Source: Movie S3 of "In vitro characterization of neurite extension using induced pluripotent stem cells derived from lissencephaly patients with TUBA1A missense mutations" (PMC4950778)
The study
The authors make neural progenitor cells from human induced pluripotent stem cells (iPSCs) of two lissencephaly patients and of controls, grow them as neurospheres, plate them to differentiate, and compare the behaviour of the young neurons.

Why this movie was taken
It is a higher-magnification view of the control culture, with no patient mutation (iPSC line 201B7, from adult human skin fibroblasts). The progenitors carry a stable CAG-promoter EGFP transgene, so cells derived from them are green, both cell bodies and processes. In the paper's glia-supported method they are re-aggregated with a human glial cell line (GDC90) that lacks EGFP, then plated on Matrigel in differentiation medium; the text implies this method was used here, but the caption does not say so. Single panel, green fluorescence, one image every 4 h; printed clock from day 0 to day 12. Scale bar 100 µm.

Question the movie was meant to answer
How do individual labelled cell bodies and their processes behave over time as a control neurosphere differentiates?

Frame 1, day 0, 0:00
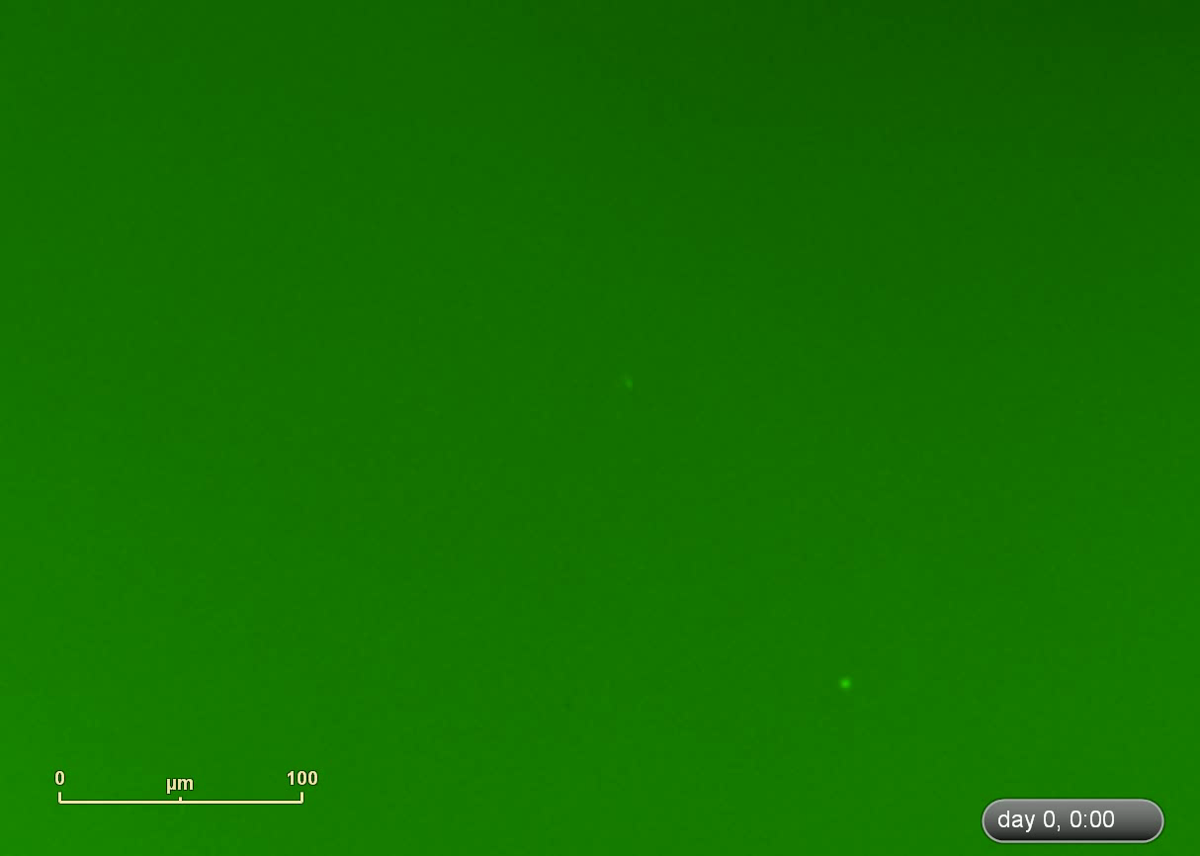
The culture is built to turn human neural progenitors into young neurons. When a neurosphere settles on Matrigel, whose laminin engages integrins, its progenitors can leave the cell cycle and send out neurites. Actin-driven growth cones pull at the tips while microtubules, polymers of α- and β-tubulin, extend behind them, stiffen the shaft and carry its cargo. TUBA1A encodes the main α-tubulin of newborn neurons, and microtubules also couple the nucleus to the leading process when a neuron migrates, so mutations can disturb both wiring and cortical layering. This control line, with normal TUBA1A, shows the baseline: when processes arrive, how steadily they grow, and whether cell bodies follow. EGFP fills progenitor-derived cells to their tips; GDC90 glia, if present, would stay unseen and could offer a substrate and trophic support.

At day 0 no labelled cell has recognisably entered this area: there is no soma or neurite, only two specks a few micrometres across, too small for intact cell bodies and probably debris or cell fragments. The diffuse glow, stronger toward one side, may be medium fluorescence or out-of-focus light from a neurosphere beyond the field; it cannot yet tell us where the sphere lies. Any labelled neurites or cells seen later will therefore probably have come in from outside.

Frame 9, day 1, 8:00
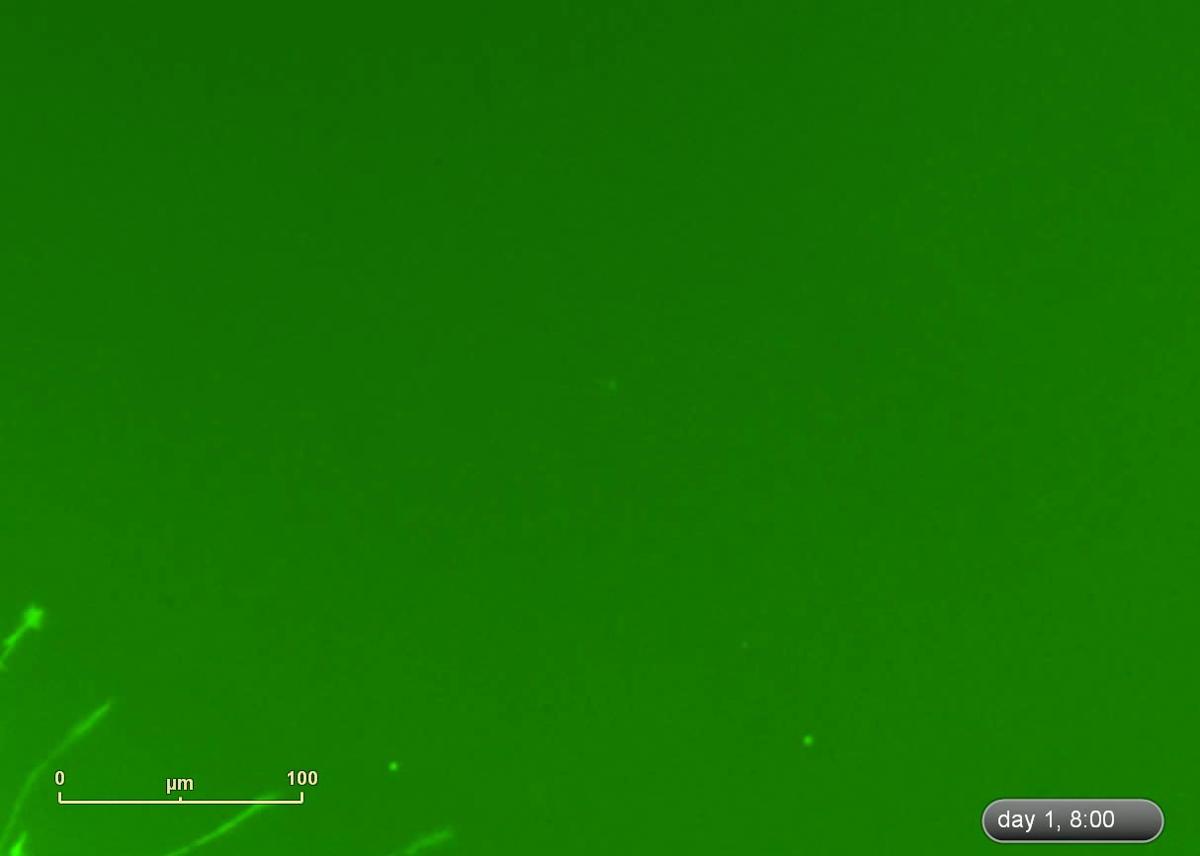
The first labelled processes have now reached this area. For about a day nothing recognisable entered; small bright marks at the near corner and edge at day 1, 0:00 and 4:00 may have been the first tips. By 8:00 several have entered together, spreading like a fan from a common side. That places the neurosphere probably just beyond this corner, on the side where the glow was stronger. The longest reaches about 70 µm into the field, so its tip advanced at roughly 13–19 µm/h, depending on whether the edge mark at 4:00 was already its tip. Zebrafish neurites on laminin average about 10–22 µm/h (PMC3587632), so this pace is typical.

The delay probably covers attachment, early differentiation and growth across the gap from the sphere. Their slender, gently curved shafts suggest microtubule-supported neurites pulled by adhering tips, though leading processes of migrating cells or progenitor processes would look similar here. One ends in a compact swelling some 8 µm across, which could be a growth cone or a small cell body. No other soma is recognisable, so processes seem to lead. The specks shift without growing, which fits loose debris.

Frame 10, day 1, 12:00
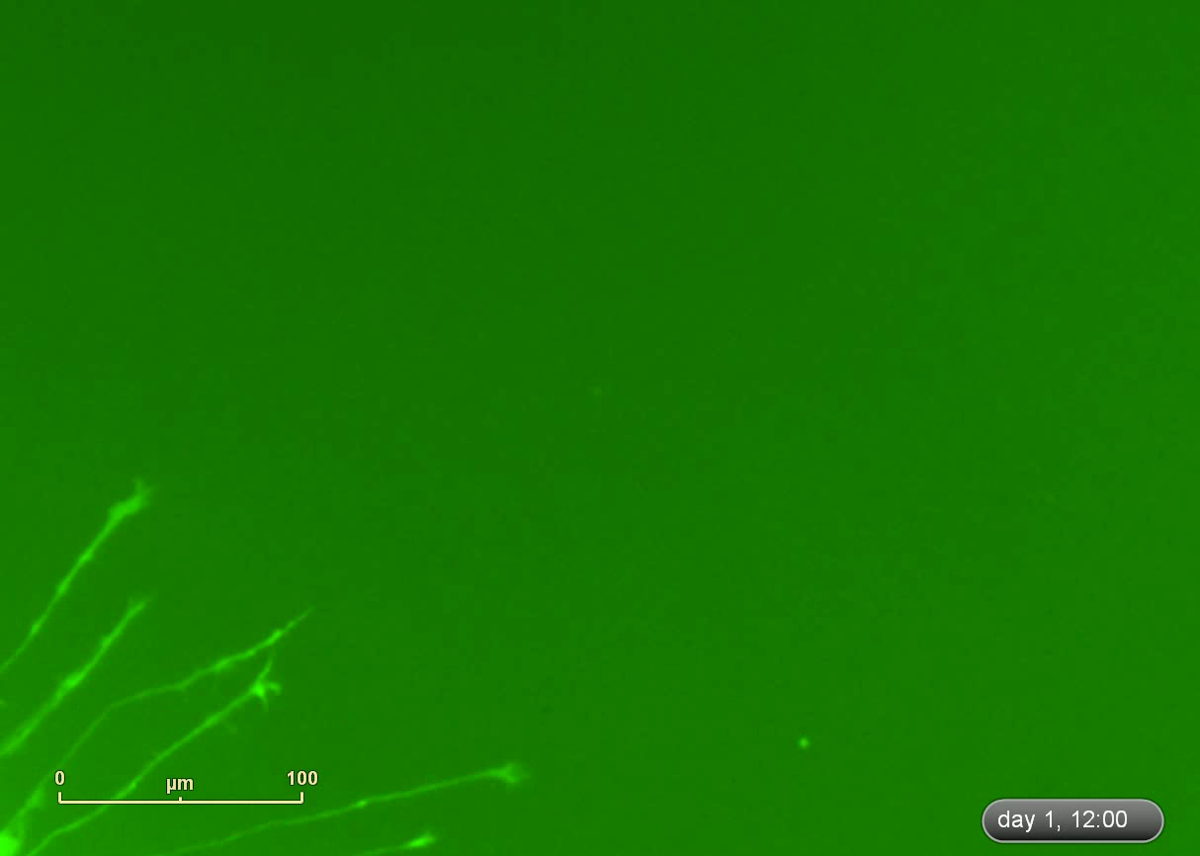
The neurites are in rapid outgrowth: most tips advance about 70–100 µm in 4 h, or 17–25 µm/h, somewhat faster than on entry, and at least two more have joined the fan. Growth is not synchronised, since the tip nearest the edge has barely moved, suggesting a pause. The compact swelling noted earlier has travelled about 70 µm at its process's tip and now splays into short fingers, so it was probably a growth cone rather than a soma. Another tip carries several prongs, as when a growth cone explores with actin-rich protrusions or starts to branch.

One neurite bends where its tip stood 4 h ago, then runs on in a new direction: the tip steered and the shaft kept its path, which fits adhesion to the substrate with microtubules consolidating behind. Small swellings along the shafts may be varicosities. A bright mass at the corner may be a soma or converging processes; no cell body has clearly followed.

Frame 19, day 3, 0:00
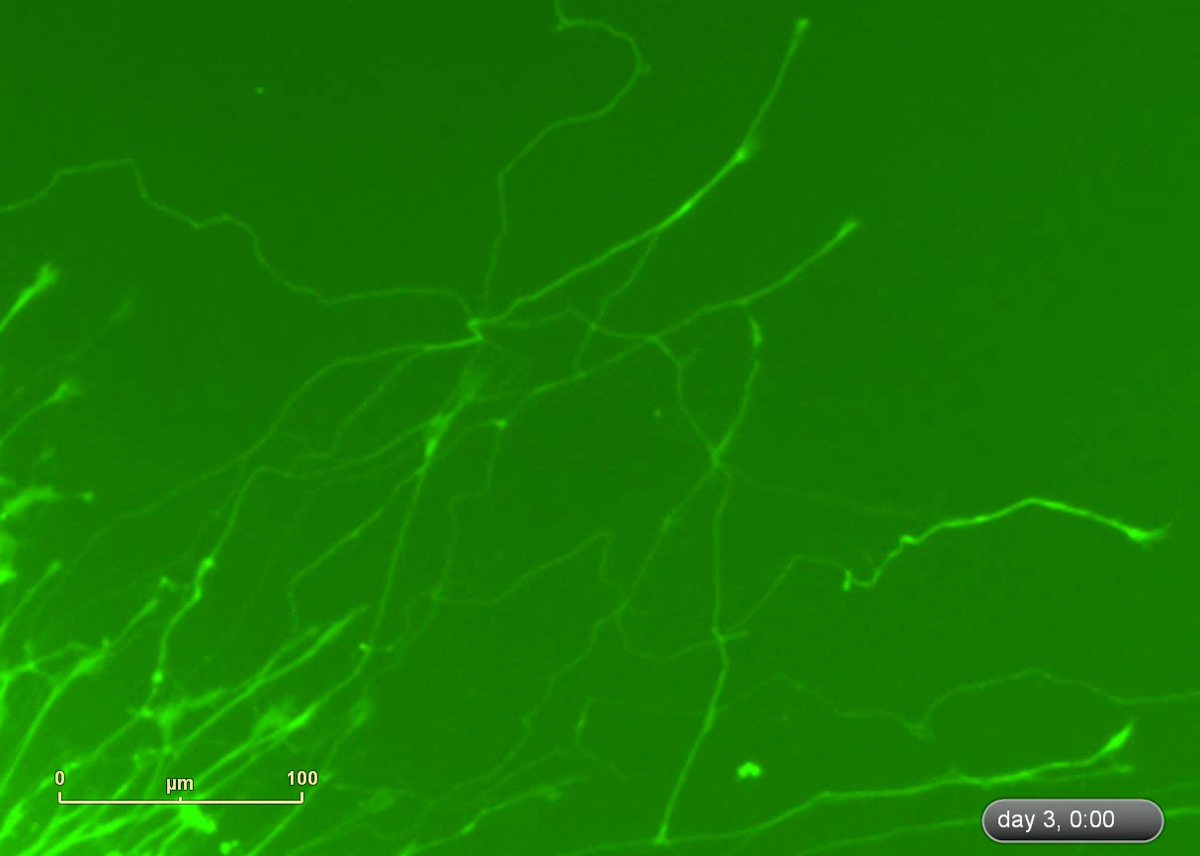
The radial fan has become a loose network: pioneer neurites crossed the field, later ones followed, and the front lost its common heading. One low-lying neurite advanced about 17 µm/h and reached the far edge by day 2, 12:00. Between then and day 2, 16:00 a process appeared from a crossing point, growing across the fan for roughly 110 µm, or about 27 µm/h; it could be a collateral branch or a sharply turned tip.

Several shafts ran close together before diverging, which suggests that neurites use one another as substrate through adhesion molecules. Many older shafts are thin, with straight runs between kinks, as if under tension between contact points; crossings alone do not show synapses.

Growth is also reversible. A long neurite that had left the field by day 2, 16:00 has its growth-cone-like end back in view at day 3, 0:00; a bend in it has been drawn back about 35 µm and the thickened shaft is crumpled behind, which fits retraction and lost anchorage. Another neurite, nearest the sphere's flank, stalled through day 2 and is no longer in place.

Near the sphere, later processes crowd in with broad, splayed swellings. Some may be arriving somata, but those seen so far change shape like large growth cones, so processes still lead.

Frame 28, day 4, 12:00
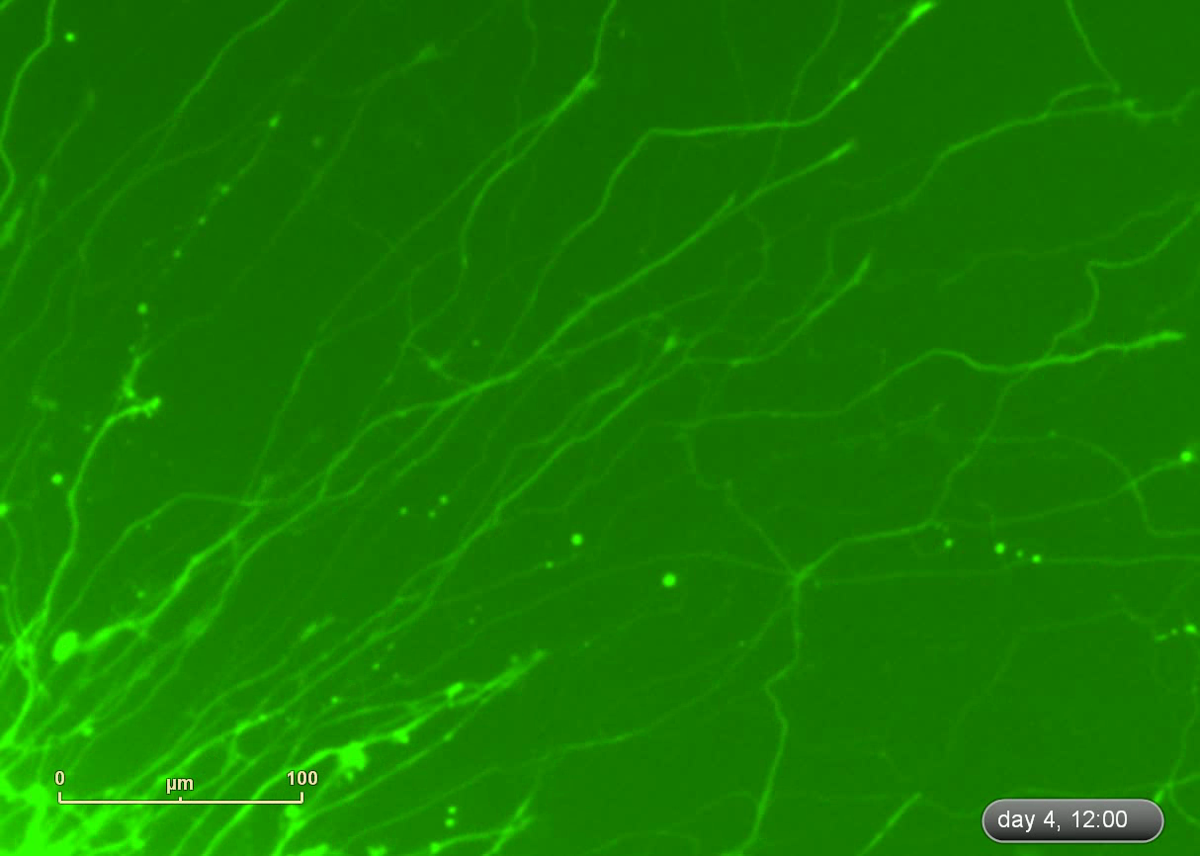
Later neurites have restored radial order over the loose early network, whose main crossing points are no longer recognisable. Many now run outward side by side and join for long stretches, and some extend beyond the field. This fits recruitment from the sphere and adhesion between neighbouring neurites. Kinks and a taut Y-shaped junction suggest that some remain under tension.

A first convincing soma, about 11 µm across, now stands out near the sphere with a thick process pointing outward. Four hours earlier a larger bright mass, itself carrying several processes, lay about 12 µm closer to the sphere, a few micrometres of which may be field shift. If this soma came from it, the cell is migrating slowly, with microtubules probably helping to draw the nucleus forward; overlapping cells could mislead here. A second, irregular body nearby could be another soma or a cluster of processes.

Some processes are also being lost: rows of separate round beads lie along neurite-like paths, suggesting fragmentation after microtubule breakdown. So even control cultures prune or lose processes while growing, although some isolated spheres may be drifting debris.

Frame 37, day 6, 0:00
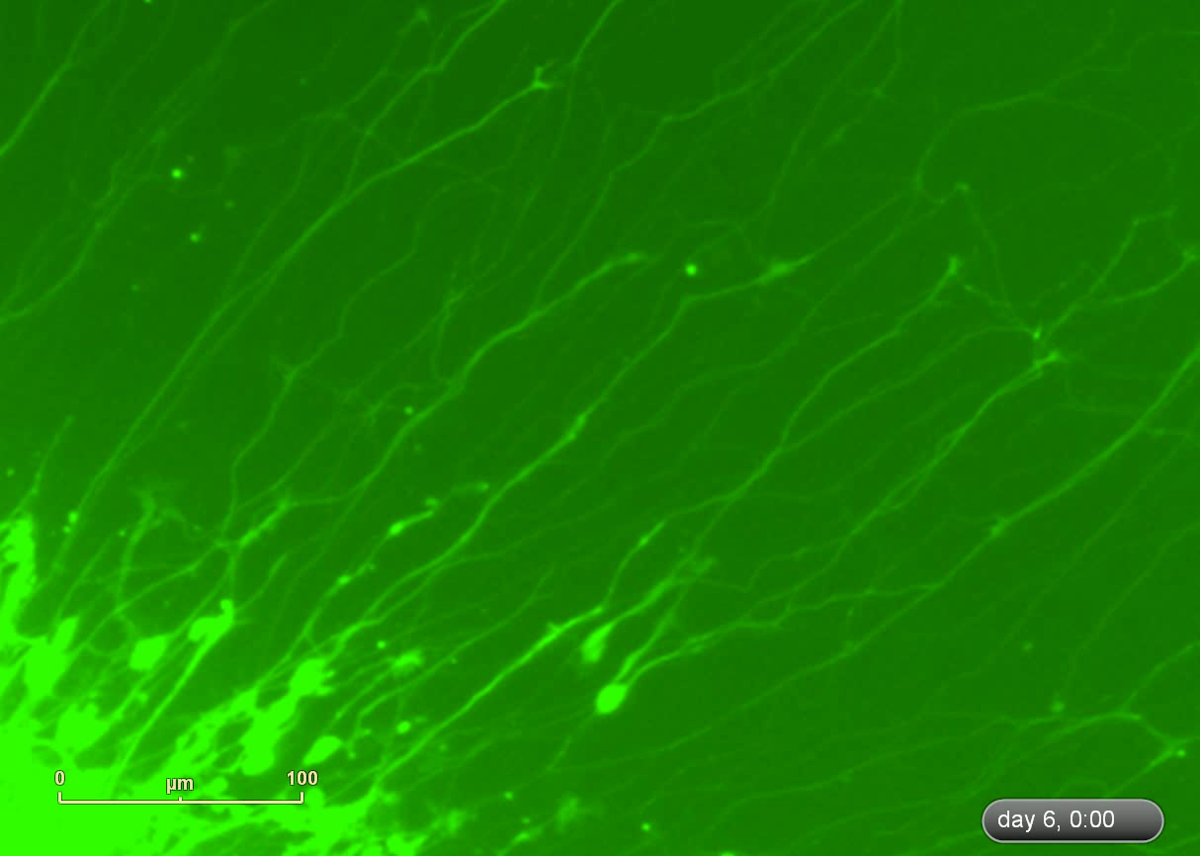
Cell bodies are now following the neurites out of the sphere. Two pear-shaped cells about 10–13 µm wide lie well ahead of it, each with a process pointing outward along the aligned neurites. If they are the bodies seen nearer the sphere at day 5, 16:00, they advanced about 3–5 µm/h once a shared field shift of nearly 20 µm is allowed for. The soma noted at day 4 moved about 13 µm in the next 4 h, with no field shift, while becoming spindle-shaped, which strengthens the case for migration. In migrating neurons elsewhere, dynein draws the nucleus forward along microtubules (PMC7080992), the step tubulin and LIS1 defects can impair. Bright somata also crowd the sphere's margin, though field shifts at day 5, 0:00 and day 6, 0:00 brought more of the sphere into view, and spreading or proliferation may add to the crowd.

Tips remain much faster: what appears to be a single neurite grew about 25 µm/h between day 5, 8:00 and 16:00.

Outward movement is not uniform. The stream on the sphere's flank reached out by day 5, 16:00, then drew back or left view. The Y-junction is gone, and another process gave way to beads by day 5, 0:00, so pruning continues.

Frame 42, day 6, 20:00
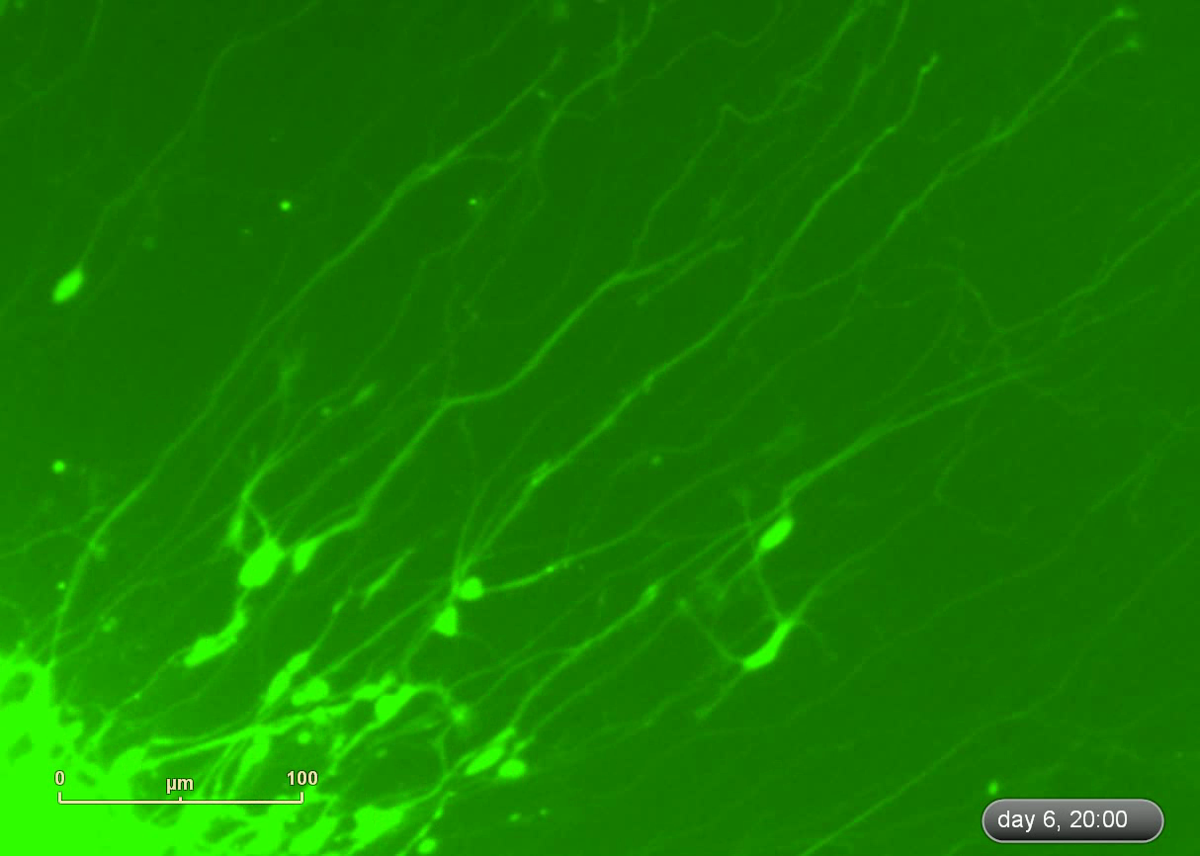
Neurite outgrowth is now joined by widespread migration of cell bodies. Two somata lay well ahead of the sphere at day 6, 0:00; now about ten are free of it, mostly oval or spindle-shaped with processes running along the aligned neurites. Several follow one another closely, as in chain migration. Another entered from beyond the sphere's flank by 16:00, then advanced about 20–30 µm.

The two lead cells, if followed correctly, averaged 4–5 µm/h after allowing for field shift, but moved in steps. One covered about 50 µm between 8:00 and 12:00, the other about 55 µm between 12:00 and 16:00; both then stopped. Such jumps suggest nuclear translocation into an established leading process, probably by microtubule-dynein pulling and actomyosin contraction. Their setback at 8:00 was largely field shift.

The lower cell slowed as its branched process gave way to several radiating processes, perhaps searching for a new direction. Meanwhile the dense flank receded 50–60 µm; about a third of this is field shift, and the rest may be dispersal or contraction.

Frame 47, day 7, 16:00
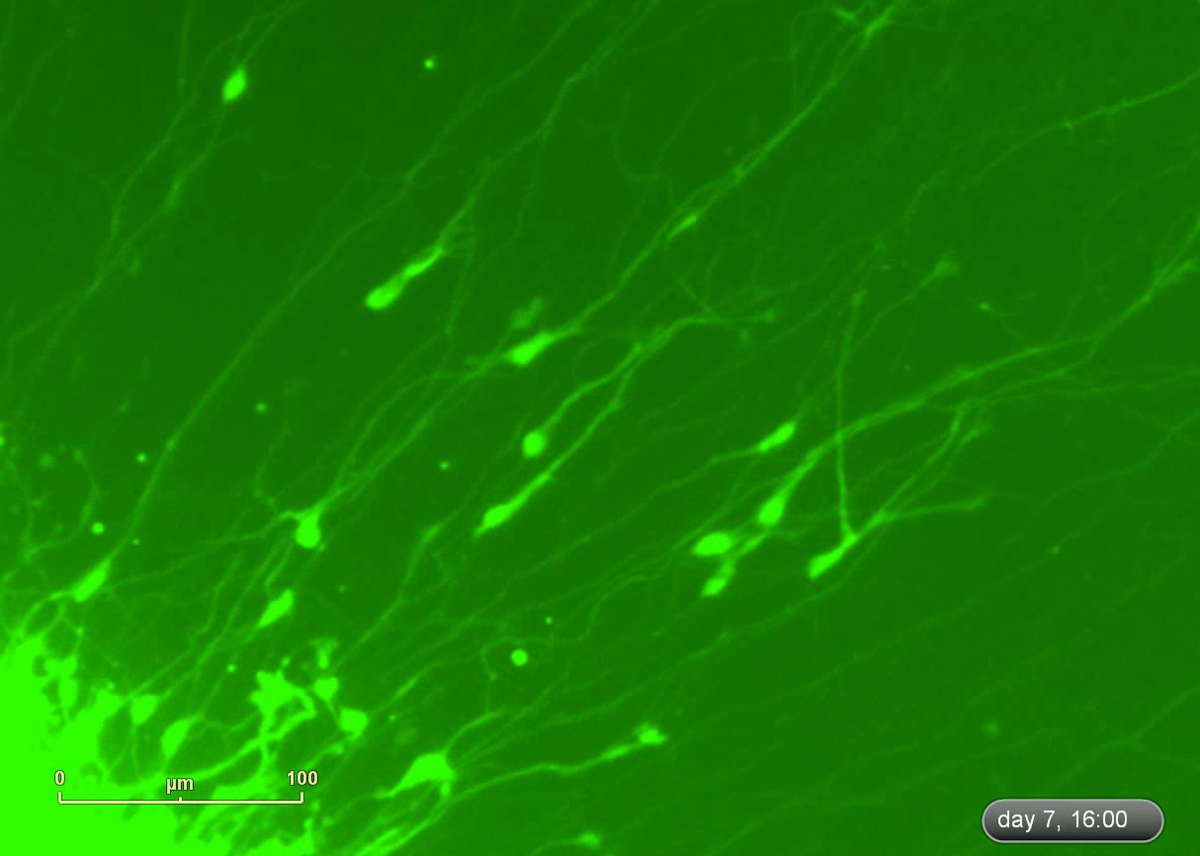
Nuclear migration now carries neurons deep into the neurite field, and about a dozen somata lie clear of the sphere. They move one by one, not as a front. The isolated cell on the far flank covered about 105 µm in 20 h, in unequal steps of roughly 12–30 µm per 4 h. Another, if followed correctly, ran roughly 150 µm in 12 h along the line of its earlier outward process, then stopped by day 7, 12:00. Such runs and pauses strengthen the case for saltatory translocation into an established leading process. One spindle-shaped soma has a thick swelling just ahead of it, perhaps the dilation into which the nucleus moves in migrating neurons elsewhere (PMC7080992).

The earlier leaders made little net progress and apparently slipped back before recovering, while followers caught up, so five somata now gather there. One carries a long process across the stream, which may be a branch testing another route. Nearer the sphere, transient bead rows and rounded bodies suggest continued pruning or some cell death.

